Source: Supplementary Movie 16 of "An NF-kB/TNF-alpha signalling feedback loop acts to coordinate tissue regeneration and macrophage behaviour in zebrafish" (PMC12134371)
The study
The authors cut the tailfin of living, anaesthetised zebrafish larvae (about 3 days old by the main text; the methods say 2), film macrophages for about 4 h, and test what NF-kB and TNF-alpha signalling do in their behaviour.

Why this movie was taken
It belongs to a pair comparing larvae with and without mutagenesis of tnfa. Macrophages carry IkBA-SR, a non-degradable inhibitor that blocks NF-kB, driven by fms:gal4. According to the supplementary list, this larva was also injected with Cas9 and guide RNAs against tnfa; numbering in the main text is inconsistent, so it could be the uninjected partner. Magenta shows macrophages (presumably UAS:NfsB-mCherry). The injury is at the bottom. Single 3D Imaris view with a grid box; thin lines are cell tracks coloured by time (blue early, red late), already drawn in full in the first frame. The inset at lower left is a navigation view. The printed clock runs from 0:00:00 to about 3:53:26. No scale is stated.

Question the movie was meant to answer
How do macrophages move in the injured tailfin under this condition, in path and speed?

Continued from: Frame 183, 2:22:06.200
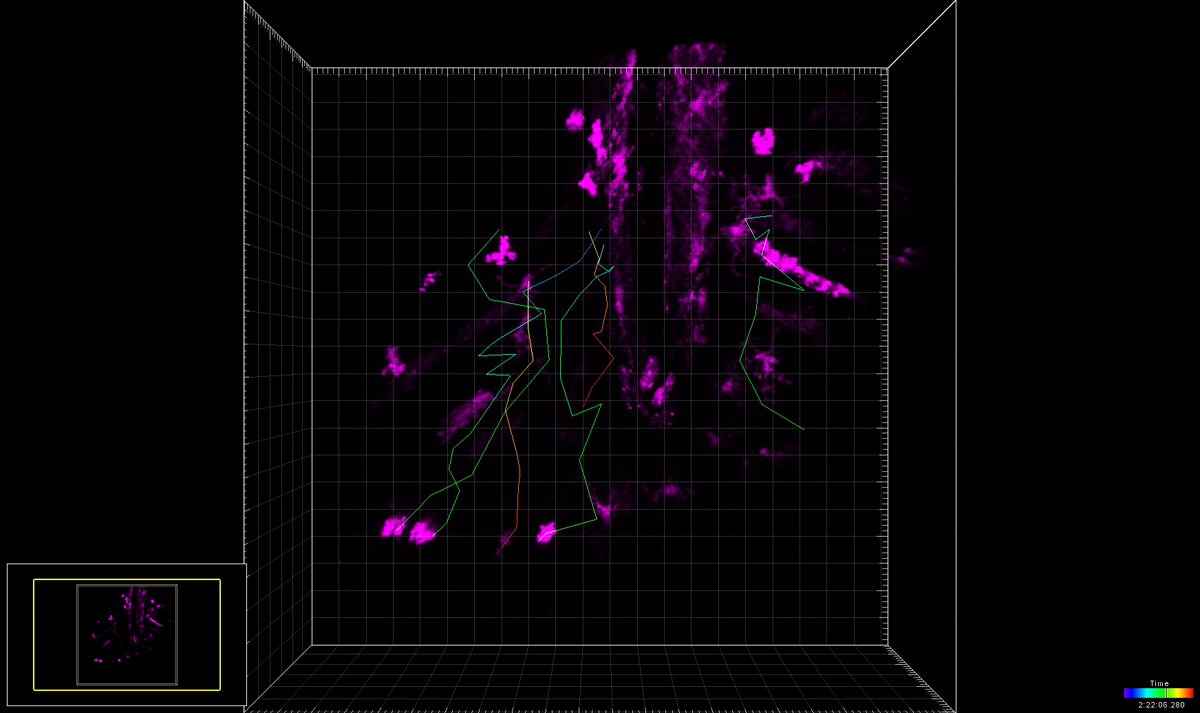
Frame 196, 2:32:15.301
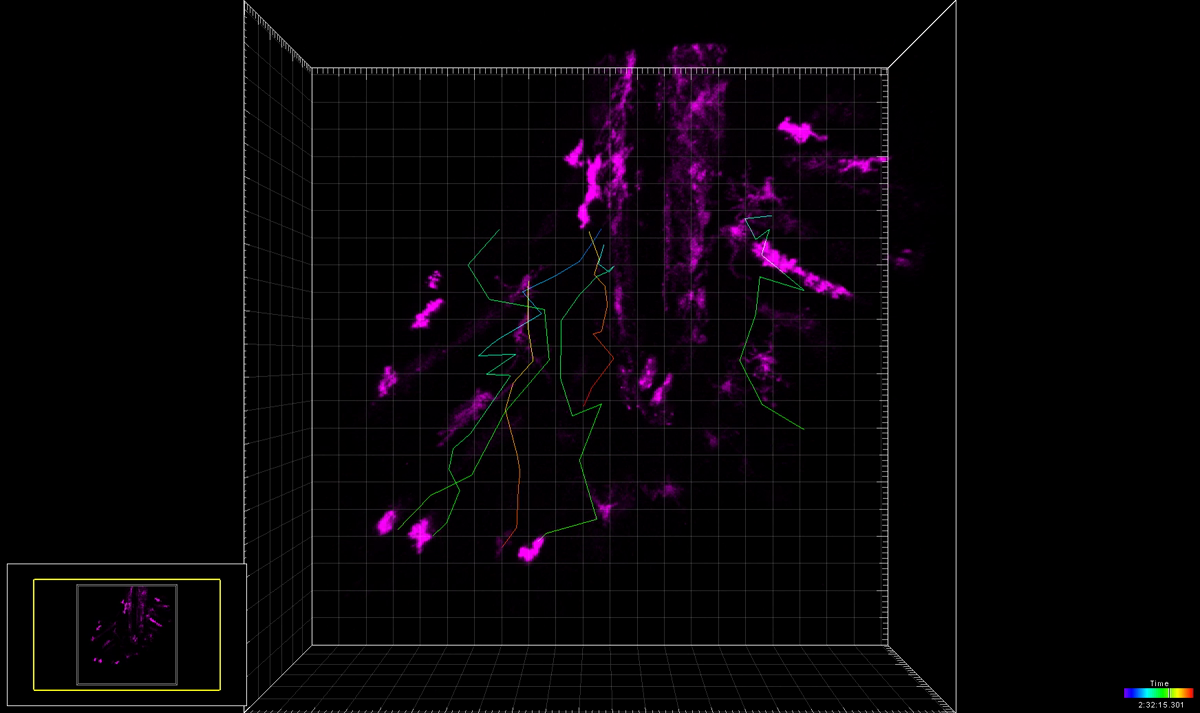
The wound-side macrophages have switched from running to slow local probing, while cells behind them are still searching and not all head woundward. Over ten minutes the leader and the overtaking cell shift less than half a grid square. The second cell bends and creeps just under one square further along and beyond their line, so that line is not a strict barrier.

In the fin, the bright macrophage stretches outward to the third cell's specks, then passes them, netting over three squares. The specks remain, so there is no sign of engulfment. At the anterior trunk edge, cells advance about one square; two align into one long signal, through overlap or contact.

On the other flank, the follower elongates rapidly outward by about two squares and the rounded cell follows suit, perhaps answering local fin cues. A bright spot reappears briefly near the lost lead cell's position, then fades, which favours movement through the imaged depth over lysis. Motility thus persists, but woundward bias varies between cells.

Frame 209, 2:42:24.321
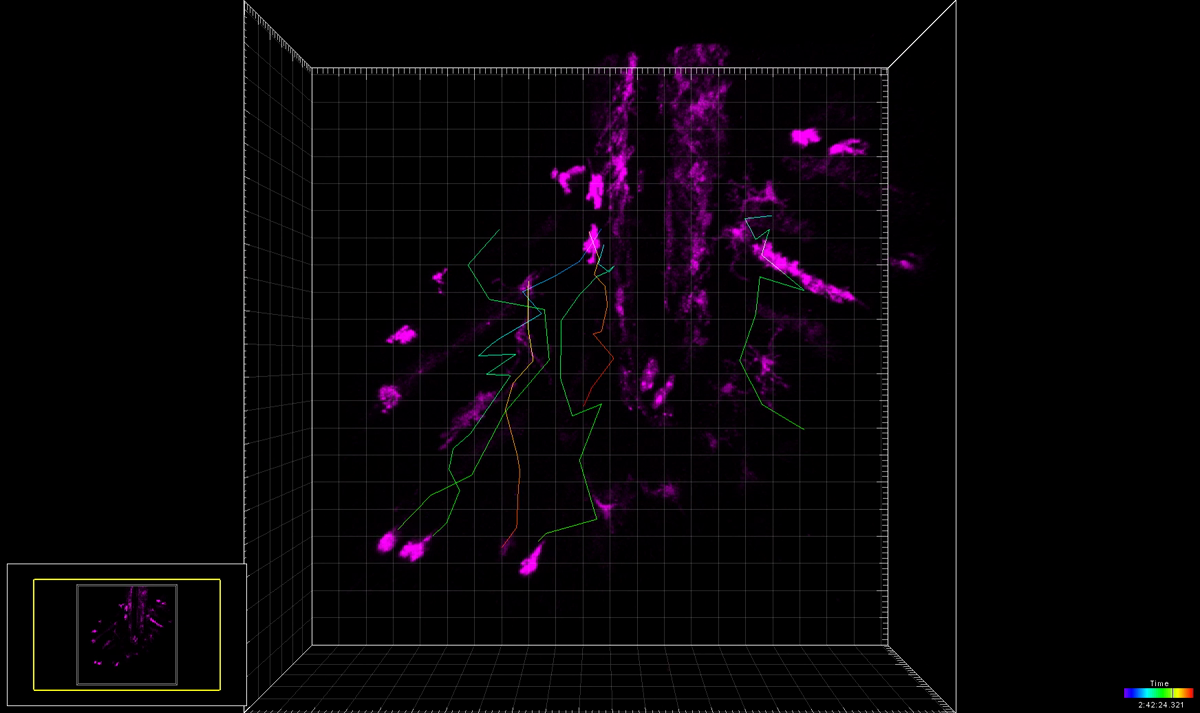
The wound-side macrophages are creeping forward rather than holding still, toward where the faint tissue signal ends, so the line where they gathered is not a fixed margin. Over ten minutes the leader and the overtaking cell each advance about two-thirds of a grid square and the second cell about half, while nearby resident cells stay put. They keep their order and stay compact, probably probing locally as they move.

At the anterior trunk edge, the two aligned cells separate, so their contact or overlap was temporary. The front one moves over one square tailward, extending recruitment, while the outer one curves and forks.

In the outer fin, one macrophage moves about one square outward and woundward. Another opens into a ring, then rounds up, which fits transient folding better than a lasting vacuole.

On the other flank, the follower doubles back against the more anterior cell, then separates outward again. Brief contact is plausible, though overlap in depth is possible. The lost lead cell has not returned.

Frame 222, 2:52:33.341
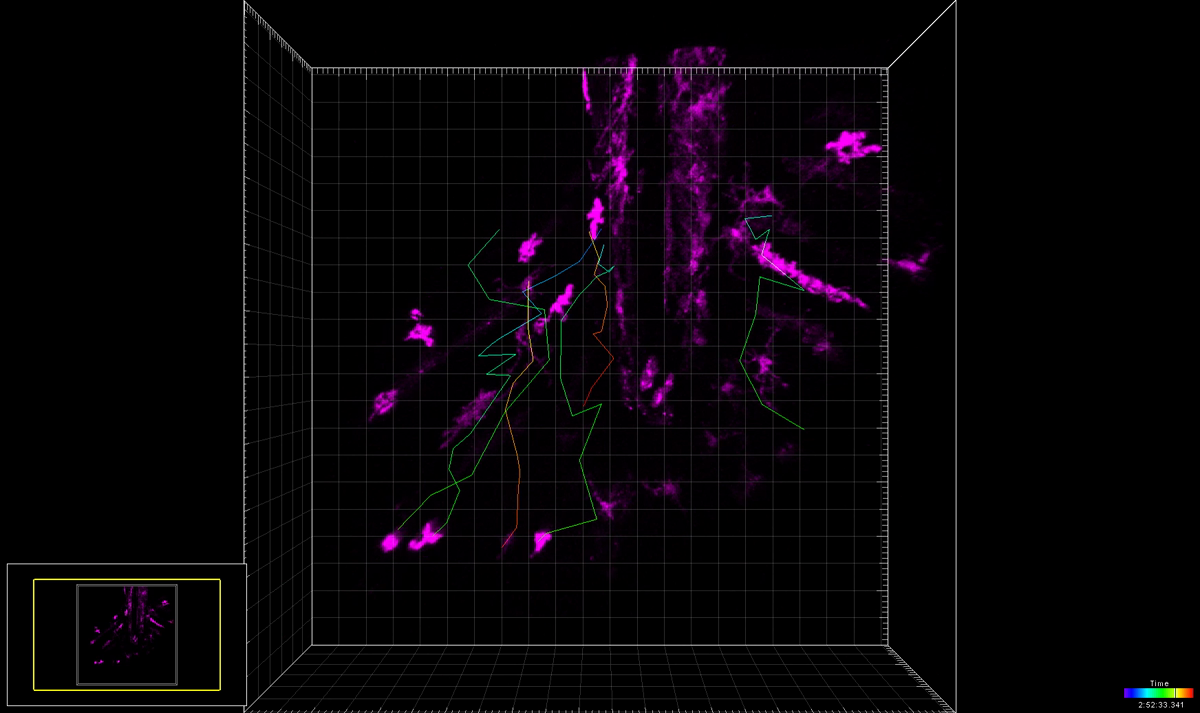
Recruitment continues from the anterior side while the wound-side macrophages stop advancing. Along the trunk edge, the front cell swings obliquely into the fin by over two grid squares, mostly in the last imaging step of about five minutes. The forked outer cell goes about three squares woundward and outward, the one between them only about one, and a new elongated cell appears behind.

The three wound-side cells stay at the line or slip back, the second cell by nearly one square and the leading group by about half or less. The creeping forward I described last time was therefore not sustained; local back-and-forth probing fits better.

On the other flank, the follower and the more anterior cell first join end to end, then form one branched mass with a dark gap. Their repeated approach makes contact more plausible, but overlap in depth is not excluded and fusion is not shown.

In the outer fin, the small body shifts over one and a half squares to lie beside the bright macrophage. It could be a moving small cell or a pulled fragment; engulfment is not visible.

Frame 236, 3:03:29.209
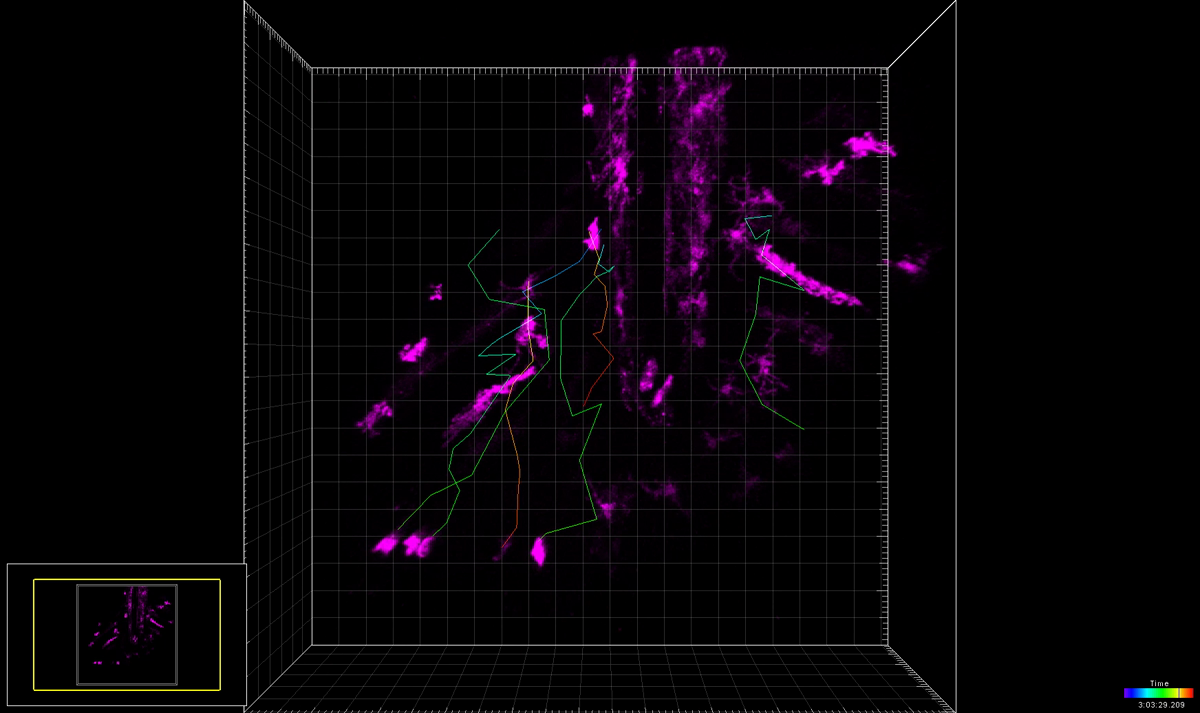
The next wave of macrophages is moving deeper into the fin while the wound-side cells hold station. The front cell first rounds up around a dark gap after nearly two grid squares, then stretches into a long thin form along the oblique fin patch, advancing about two more. The patch may guide it, though overlap in depth would look the same. The forked outer cell follows, accelerating from about one square per step to nearly two, and matches the start of a late track. The cell still at the trunk edge shifts only about half a square, and the one behind it becomes compact.

On the other flank, the branched mass separates into two intact cells about two squares apart, which argues against fusion. In the outer fin, the small body moves anteriorly, away from the bright macrophage, so it was not engulfed.

The wound-side cells move about half a square or less, consistent with continued local probing. Recruitment therefore continues past three hours despite the intended NF-kB block.

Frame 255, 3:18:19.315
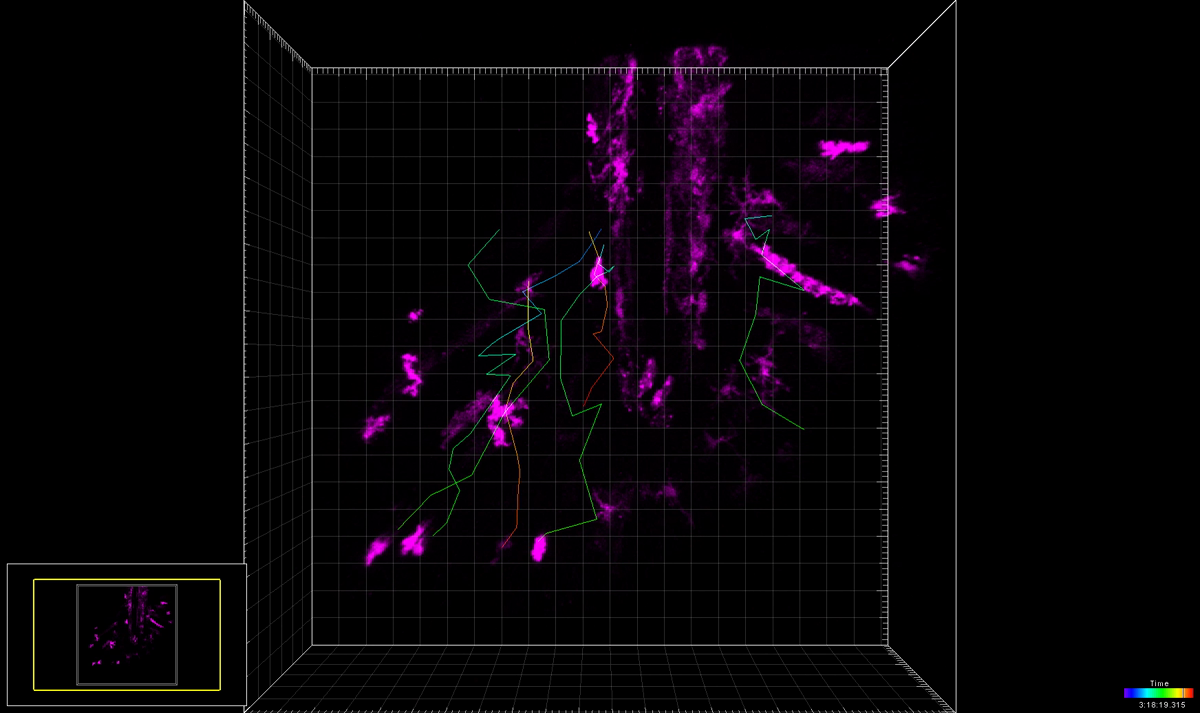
The second wave of macrophages keeps advancing, but its two leading cells have converged and their paths can no longer be separated. The forked follower stretches along the late track, then nets about three grid squares to the oblique patch. There its signal meets the long front cell, curls around a dark gap and becomes one multilobed mass, while the patch dims. The two may be in contact or overlapping in depth, or the front cell may have left the imaged volume; neither fusion nor engulfment is shown. The dimming does suggest that much of the earlier brightness along the patch was the moving cell.

The slow trunk-edge cell now joins a late track, moving about one and a half squares tailward. On the other flank, the paired cells part again: one travels over two squares outward and woundward, the other shortens nearly in place. The wound-side cells change shape but stay within about half a square. Recruitment and local probing thus continue side by side, despite the intended NF-kB block.

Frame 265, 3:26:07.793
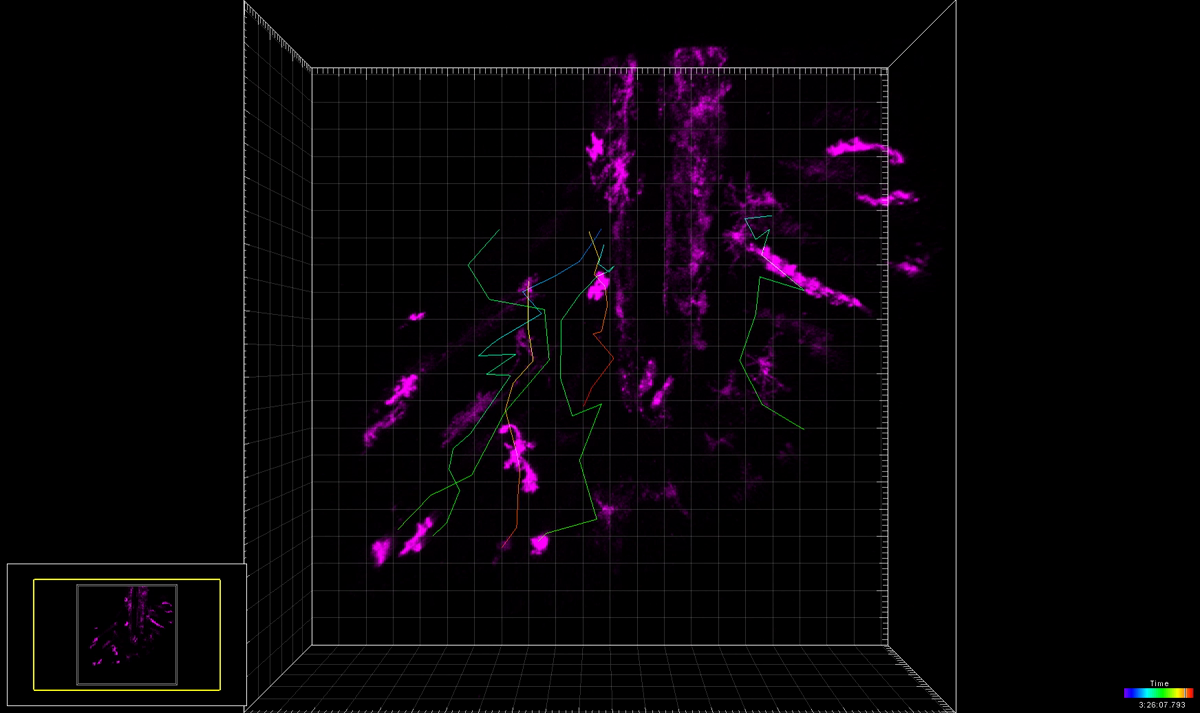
The second wave of macrophages has broken away from the oblique patch and is heading woundward again. In one imaging step, the merged signal shifts just under two grid squares along the late track. It draws out into a compact front lobe, a branched middle and a hooked tail. This could be one polarised cell dragging an unretracted rear, or the two converged cells moving in file, so their identities remain unresolved. The dim patch stays behind, confirming a separate stationary structure.

In the outer fin, the bright macrophage stretches along the oblique axis until it lies nearly end to end with its lengthening neighbour. Their shared alignment suggests tissue guidance, though contact is also possible. On the other flank, the paired cells elongate roughly in parallel with little net travel.

The trunk-edge cell and the one behind it shift tailward by only about half a square, while the wound-side cells mainly change shape. Under the intended NF-kB block, polarisation and shape change thus continue even where net migration is slow.

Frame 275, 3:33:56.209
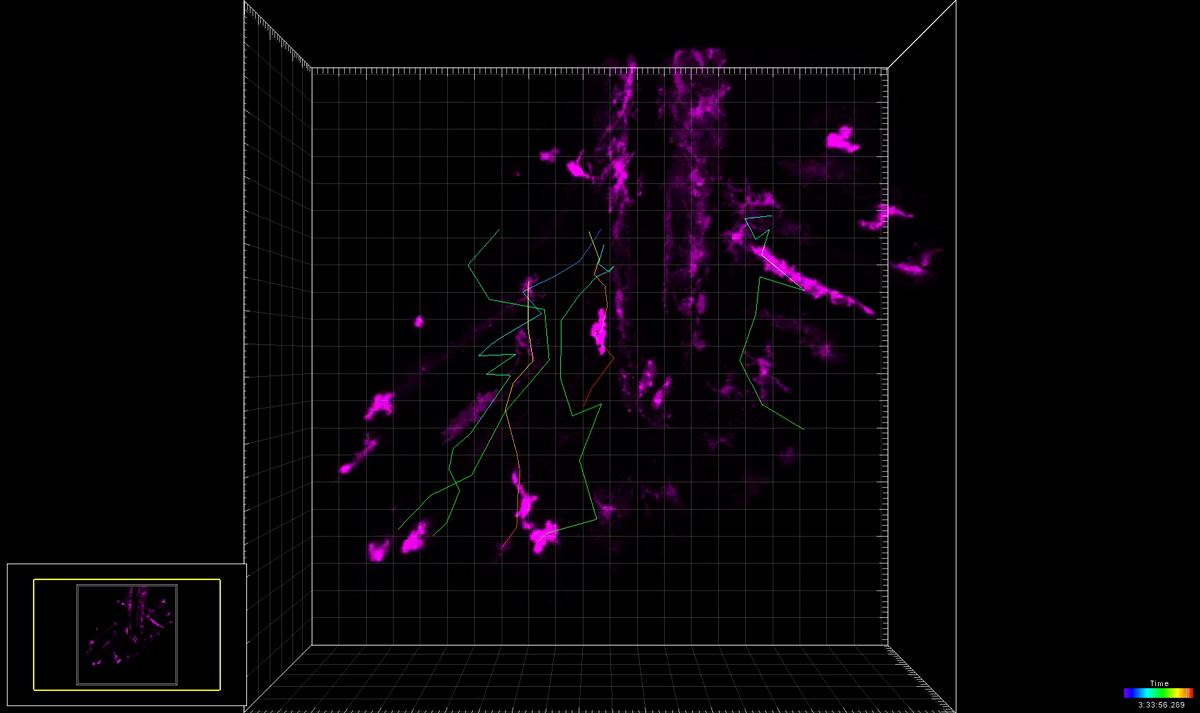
The second wave is reaching the wound-side group: the merged signal divides into two separately moving bodies, and for one imaging step they and the second cell are three distinct bodies, which favours two macrophages in file over one dragging an unretracted rear. The front body runs about one and a half grid squares first, then joins the second cell's signal at the injured end in one lobed mass. This may be contact or overlap in depth; fusion is not shown. The rear body follows by about two squares in all, drawing in its trailing end.

In the outer fin, the bright macrophage's neighbour first throws a long thin process outward and woundward, then shortens as its body advances, a protrude-then-pull sequence probably driven by actin at the front and contraction behind. Their end-to-end alignment was temporary.

The trunk-edge cell speeds up, advancing over one and a half squares tailward, while the one behind leaves the trunk outward. On the other flank, one elongated cell rounds up. The leader and overtaking cell stay put, so recruitment continues under the intended NF-kB block without uniform motion.

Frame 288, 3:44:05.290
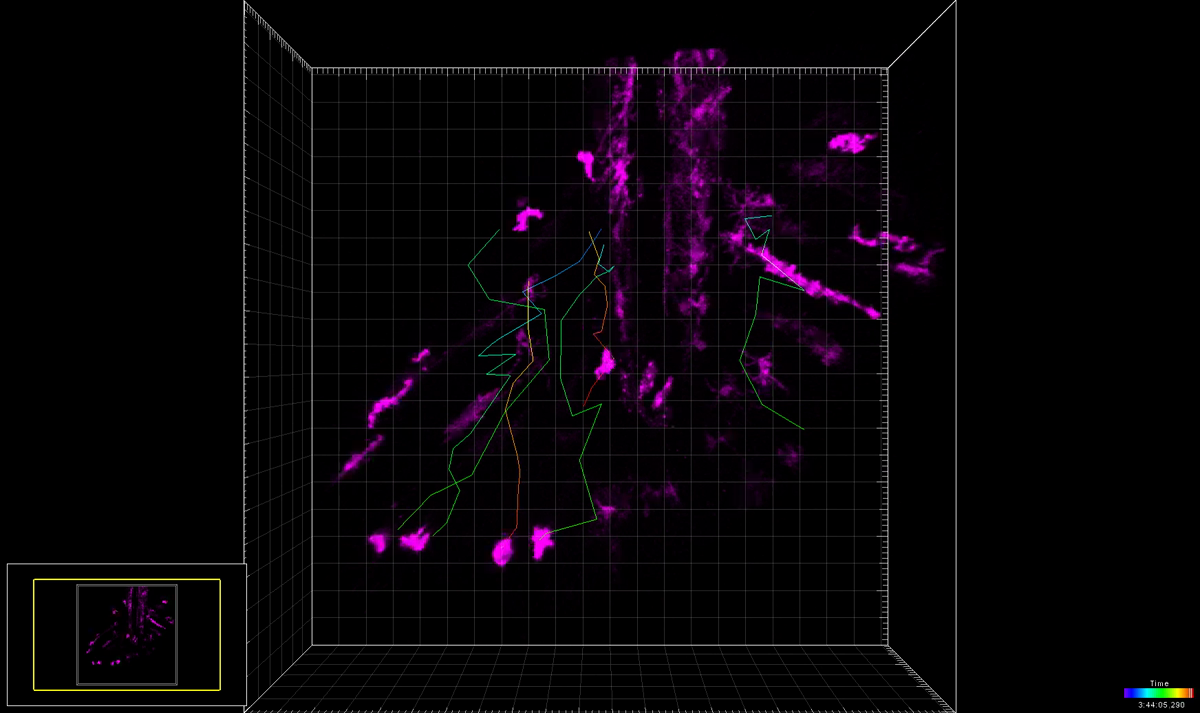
The second wave of macrophages has now arrived among the wound-side cells. The rear body of the file shortens, covers about two grid squares to the injured end, passes beside the second cell's lobed signal, then separates and rounds up. Only two separate bodies remain where I expected three, but the second cell's signal now covers nearly twice the area it did before the front body met it. That body therefore most likely still lies against or over the second cell; fusion is not shown. The leader and overtaking cell stay within half a square, so arriving cells again settle into local probing.

The trunk-edge cell steps outward, then swings back, netting just over one square tailward. Behind it, a bright macrophage moves out into the fin, while another stays at the trunk.

In the outer fin, the bright macrophage and its neighbour stretch again along the oblique axis, and the small body draws near in line. This repeated alignment strengthens the case for tissue guidance. On the other flank, one of the formerly paired cells, now almost four squares from its partner, extends a long process beside the branched cell of the fin margin. Shape change and recruitment persist under the intended NF-kB block.

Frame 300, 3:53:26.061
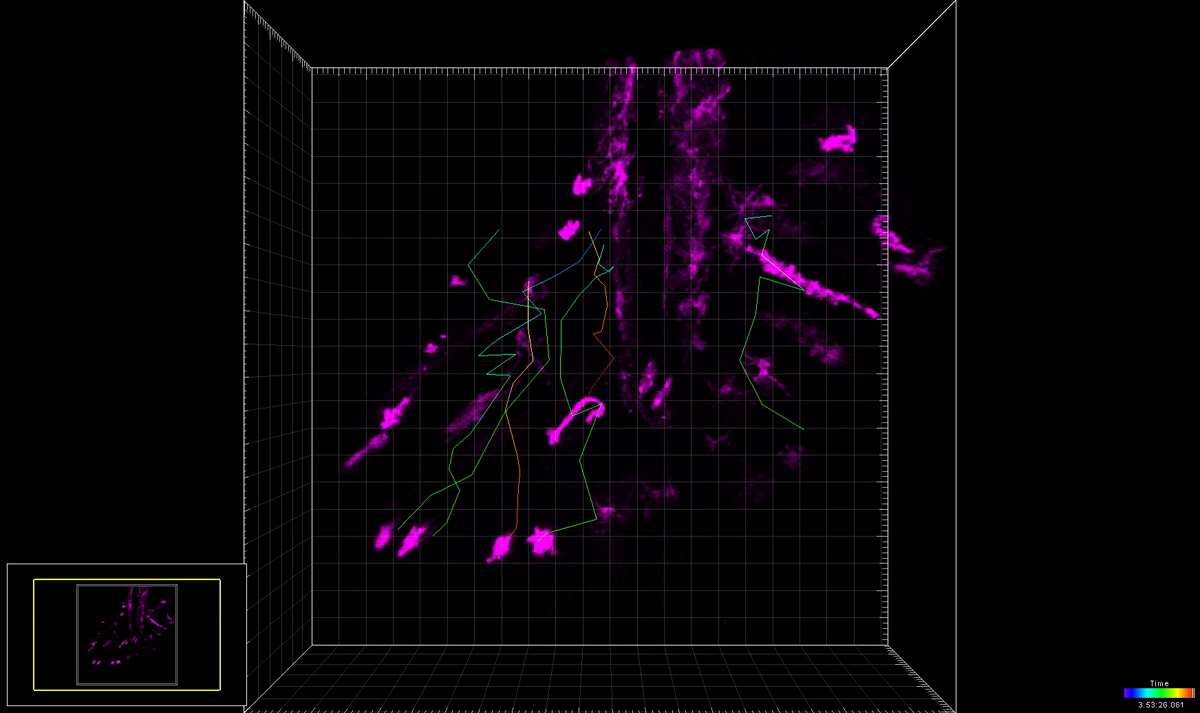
Macrophage recruitment is still under way as the movie ends, with uneven motion. Over nine minutes the trunk-edge cell turns off the trunk, stretches obliquely and nets about two grid squares outward and woundward, ending with a knobbed front and a hooked rear, probably still unretracted. The anterior fin cell instead turns back trunkward by about one and a half squares, beside a cell creeping tailward. A small body appears near its former position and drifts outward and woundward, either a newcomer or a detached piece.

In the outer fin, the bright macrophage shortens while its neighbour extends, then draws back toward it. On the other flank, the cell beside the branched fin-margin cell retracts its long process.

Four separate signals hold station at the injured end, within half a square. The second cell's signal keeps its nearly doubled area, so two macrophages probably lie together there and about five have gathered. If IkBA-SR is active, blocking NF-kB spares polarity, motility and arrival near the wound here; any effect on speed or of tnfa loss needs comparison across larvae.

